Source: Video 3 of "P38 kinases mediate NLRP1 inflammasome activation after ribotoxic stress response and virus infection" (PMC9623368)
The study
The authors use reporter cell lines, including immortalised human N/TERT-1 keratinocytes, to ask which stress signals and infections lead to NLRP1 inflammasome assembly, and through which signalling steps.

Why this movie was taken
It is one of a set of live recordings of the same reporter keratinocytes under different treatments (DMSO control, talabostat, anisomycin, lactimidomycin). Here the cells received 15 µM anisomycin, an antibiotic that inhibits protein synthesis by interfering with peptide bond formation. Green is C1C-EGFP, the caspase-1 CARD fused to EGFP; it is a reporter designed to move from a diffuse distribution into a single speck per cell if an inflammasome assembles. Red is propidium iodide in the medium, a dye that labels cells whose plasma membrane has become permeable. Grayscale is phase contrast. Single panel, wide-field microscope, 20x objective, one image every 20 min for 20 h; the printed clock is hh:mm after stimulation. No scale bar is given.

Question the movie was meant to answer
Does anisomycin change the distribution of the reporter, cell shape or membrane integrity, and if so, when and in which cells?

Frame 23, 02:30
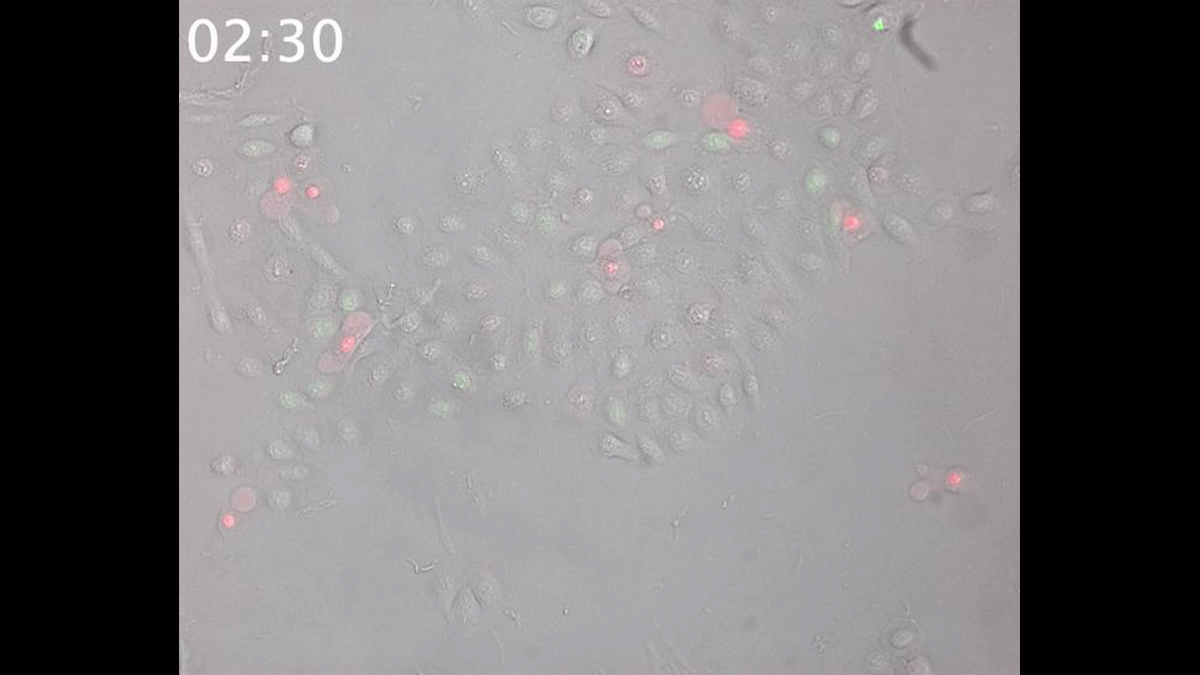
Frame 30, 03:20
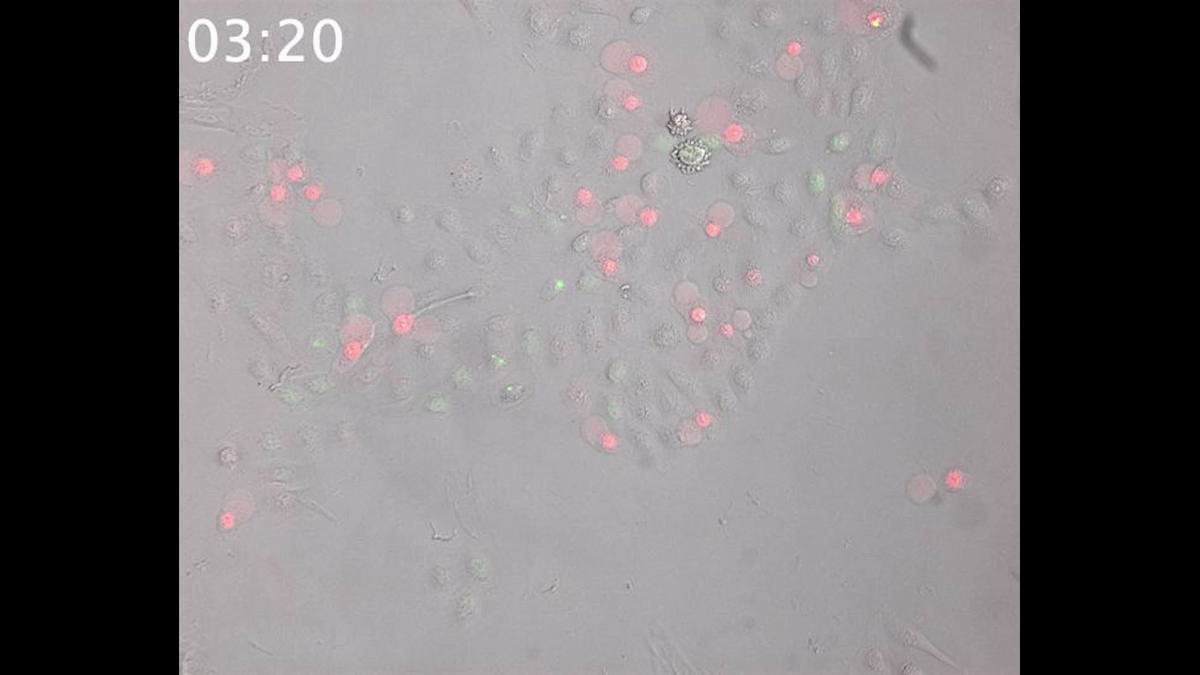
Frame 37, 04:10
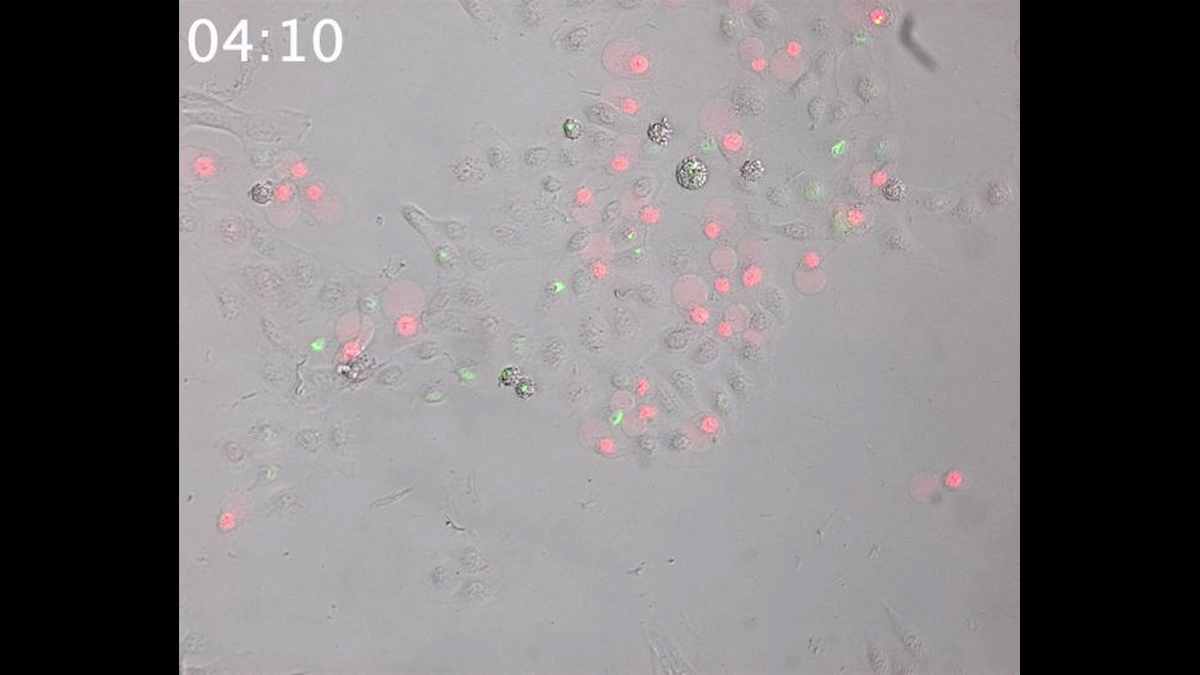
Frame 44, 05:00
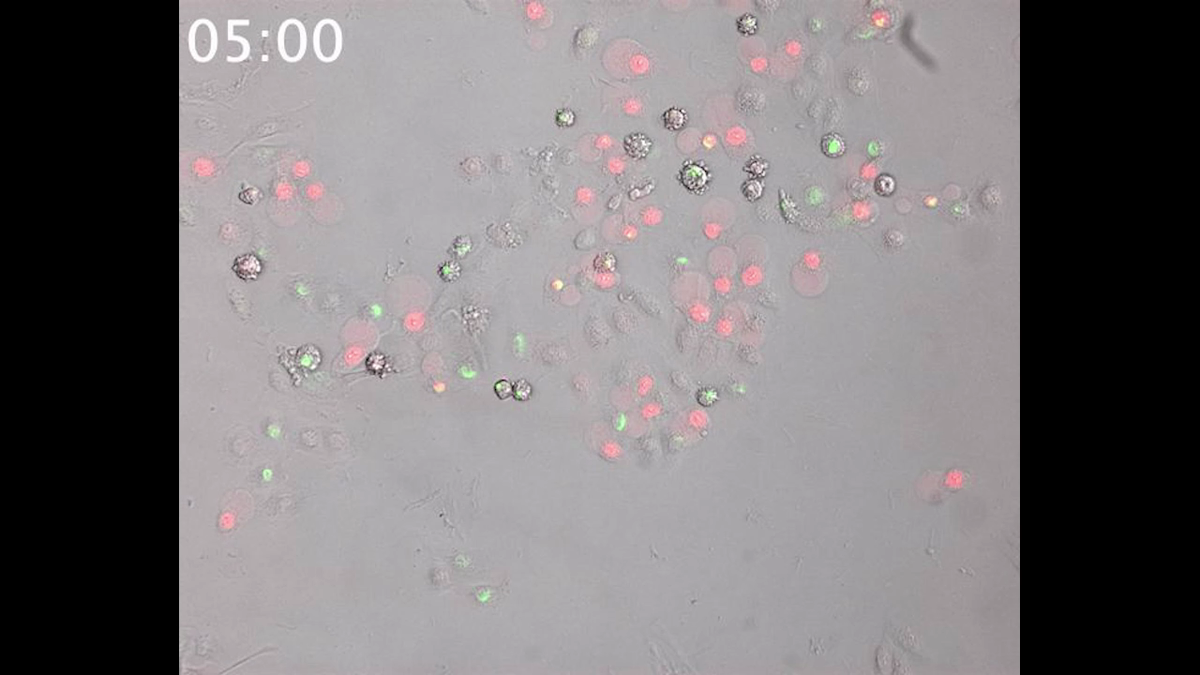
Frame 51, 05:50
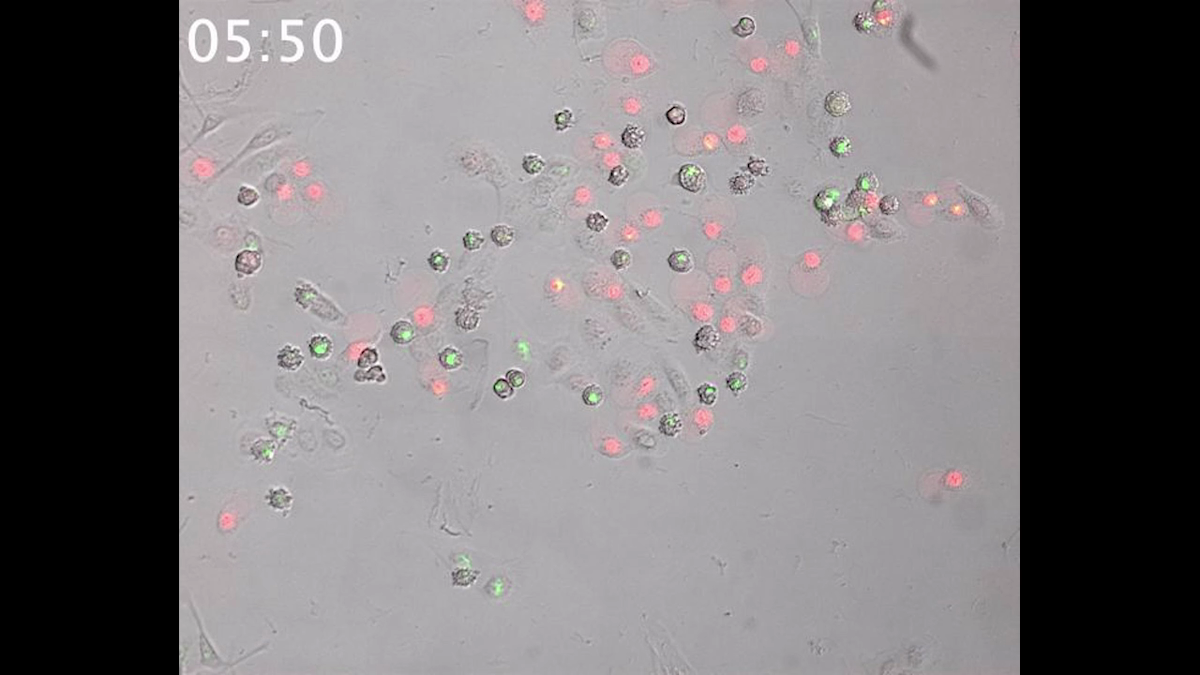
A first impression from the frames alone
Reporter-poor cells switch from ballooning lysis to dye-excluding contraction as time under drug increases. Seen: ballooning, propidium iodide-positive death of mostly reporter-poor cells begins at about 01:30, slows after 03:50 and nearly stops by 05:50. Reporter-poor cells that are still spread then contract and bleb without clear dye entry. Reporter competition for caspase-1 sites cannot easily explain a change among cells with little reporter, so elapsed time or pre-existing cell state may set the fate. Established: caspase-3 can cleave gasdermin D at a site that inactivates it, and a translation block depletes short-lived proteins. Inference: a slower apoptotic programme, or loss of a labile pyroptosis component, closes the lytic window a few hours in. The simpler alternative is that the most NLRP1- or gasdermin-rich cells die first and leave a different subpopulation.

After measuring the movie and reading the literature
Early bursting death gives way to shrinking death
In one film of skin cells given a protein-synthesis blocker, 29 of 33 bursting deaths in cells without visible reporter came before 4 hours, and shrinking deaths mostly came after; the shift is real, but it fits a fast and a slow death programme already described for these cells, and its cause was not tested.

What could not be tested comes first. The movies contain no parental line, NLRP1 knockout, caspase-3 inhibitor, gasdermin D measurement or apoptosis marker. The order of deaths is seen; its cause is not tested.

Keratinocytes under anisomycin die in two visibly different ways. Some swell, balloon and admit propidium iodide. Others round up, shrink and bleb while keeping the dye out. The first reader saw the first give way to the second among cells with little reporter, and proposed that a lytic window closes.

The order is real in this field. After removing repeated frames (true interval 10 min), 29 of 33 primary lyses without visible green came by 03:50 and four from 4.5 to 6.0 h. Contracted, dye-excluding cells rose from 7 at 4 h to 58 at 8 h; 17 of the 58 had no detectable green. Spread non-green cells lysed 26 times in 179 cell-hours at 2-4 h and 3 times in 91 at 4-6 h. DMSO and talabostat show no mass contraction.

Several measurements cut against a closing window. Seven green cells lysed at 4.5-5.8 h, so across all cells the rate at 4-6 h fell less than 2-fold (27 in 199 to 10 in 131 cell-hours). Lactimidomycin repeats the order but not a lasting fall: 3 in 30 cell-hours at 6-8 h. 'Reporter-poor' is a soft label: 36 of 59 contracted cells became green. A speck-centred test called six late specks 'lysis first', which I could not reconcile with the dye tracks.

The simplest account is a race between a fast and a slow programme. The source paper plots dye uptake from about 2 h in wild-type cells but only from 7-8 h without NLRP1, with caspase-3 cleaved either way at 20 h. It does not separate the morphologies or relate them to reporter level in what I read. The nearest paper, on N/TERT-1 cells under UVB, describes the sequence directly: ballooning pyroptosis first, shrunken apoptotic cells by 6 h, through p38/NLRP1 and JNK arms. What is new here is the ribosome-inhibitor setting and the per-cell rates. I call it a new case of a known kind.

The open point is the drop in lysis per surviving non-green cell. Early loss of sensitive cells and inhibition of gasdermin D predict the same curve, and one field per drug cannot separate them. Tracking parental cells with and without an apoptotic-caspase inhibitor, scoring lysis after 4 h, would. I put loss of lytic capacity at 0.12.

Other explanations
These are not mutually exclusive; figures are the chance that each contributes.

1. Depletion of sensitive (NLRP1- or gasdermin-rich) cells, about 0.5. For: needs no switch; early lysed and later contracted cells differ in reporter. Against: lysed cells are not clustered (0.29 vs 0.26 expected, p=0.32, 30 lysed and 83 contracted; Video 4 0.10 vs 0.15, p=0.79), so no clonal or local pattern supports it. NLRP1 and gasdermin cannot be measured here.

2. Closure of the lytic window by apoptotic caspase cutting gasdermin D, about 0.2. For: the non-green fall; no primary lysis track at 6-10 h apart from one at 6.0 h. Against: 7 green cells lyse at 4.5-5.8 h; Video 4 has no lasting fall; late green foci mostly appear at or after rounding, so they do not prove inflammasomes without lysis; the speck-centred test finds some late 'lysis first'. Needs a gasdermin D time course and caspase-3 inhibition; neither is available.

3. Loss of a labile pyroptosis component through the translation block, about 0.1. Against: the same exceptions, and lactimidomycin, another translation inhibitor, shows no lasting fall. NLRP1-N is low at 20 h with anisomycin, too late to be informative. Needs translation block before another NLRP1 trigger; not available.

4. Soft reporter label, about 0.5 as a part: 36 of 59 contracted cells became green. Cannot explain the 19 of 70 contracted cells without detectable green at 10 h, though reporter below detection is possible.

5. Imaging artefact, below 0.05. Repeats were removed; PI is detected throughout; contraction is obvious by eye.

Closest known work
Nearest: PMC11671030 (opened): UVB-treated N/TERT-1 keratinocytes. Same: ballooning pyroptosis first (about 3 h by shape, from 2 h by DRAQ7), shrivelled dark apoptotic cells by 6 h (first pSIVA signs after 4 h); p38/NLRP1 vs JNK arms. Left as new: anisomycin and lactimidomycin, the caspase-1 CARD reporter, and lysis per surviving non-green cell.

PMC11903881 (opened): primary keratinocytes, Portimine A or anisomycin; NLRP1-dependent gasdermin D p30, and under Portimine A NLRP1-independent caspase-3/gasdermin E death. Differs: 24 h blots, no fate timing.

PMC9343085 (opened): mouse NLRP1b; lower caspase-1 or gasdermin D switches pyroptosis to apoptosis. Differs: macrophages, knockdown and model rather than time under drug.

PMC10465324 (opened): EEF2 toxins and anisomycin in airway and corneal cells; no fate order in the passages read.

PMC12796841 (abstract only): caspase-3/7 cuts gasdermin D at D87 and blocks pyroptosis in THP-1-derived macrophages.

PMC6505044 (abstract only): caspase-1 drives apoptosis without gasdermin D.

Robinson et al. 2022, cited by these papers for ZAK-NLRP1, was not found in the open collection and not read.

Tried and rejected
Diffuse green at fixed sites (01:30-02:00) as fate predictor: low power, because green is compressed and 53 of 59 later-contracting cells read undetectable. Speck onset vs fate: from 5 h, median lag to contraction is zero or negative, so late specks cannot prove new inflammasomes; 12 of 64 (Video 3) and 4 of 63 (Video 4) were called 'lysis first', some late, in conflict with the PI tracks and unresolved. Spatial clustering: none. Raw contraction tracks (154) were inflated by several peaks per cell; de-duplicated counts used. Rates after 8 h rest on few cells and are not interpreted. Reporter delaying lysis: Video 4 does not support it.

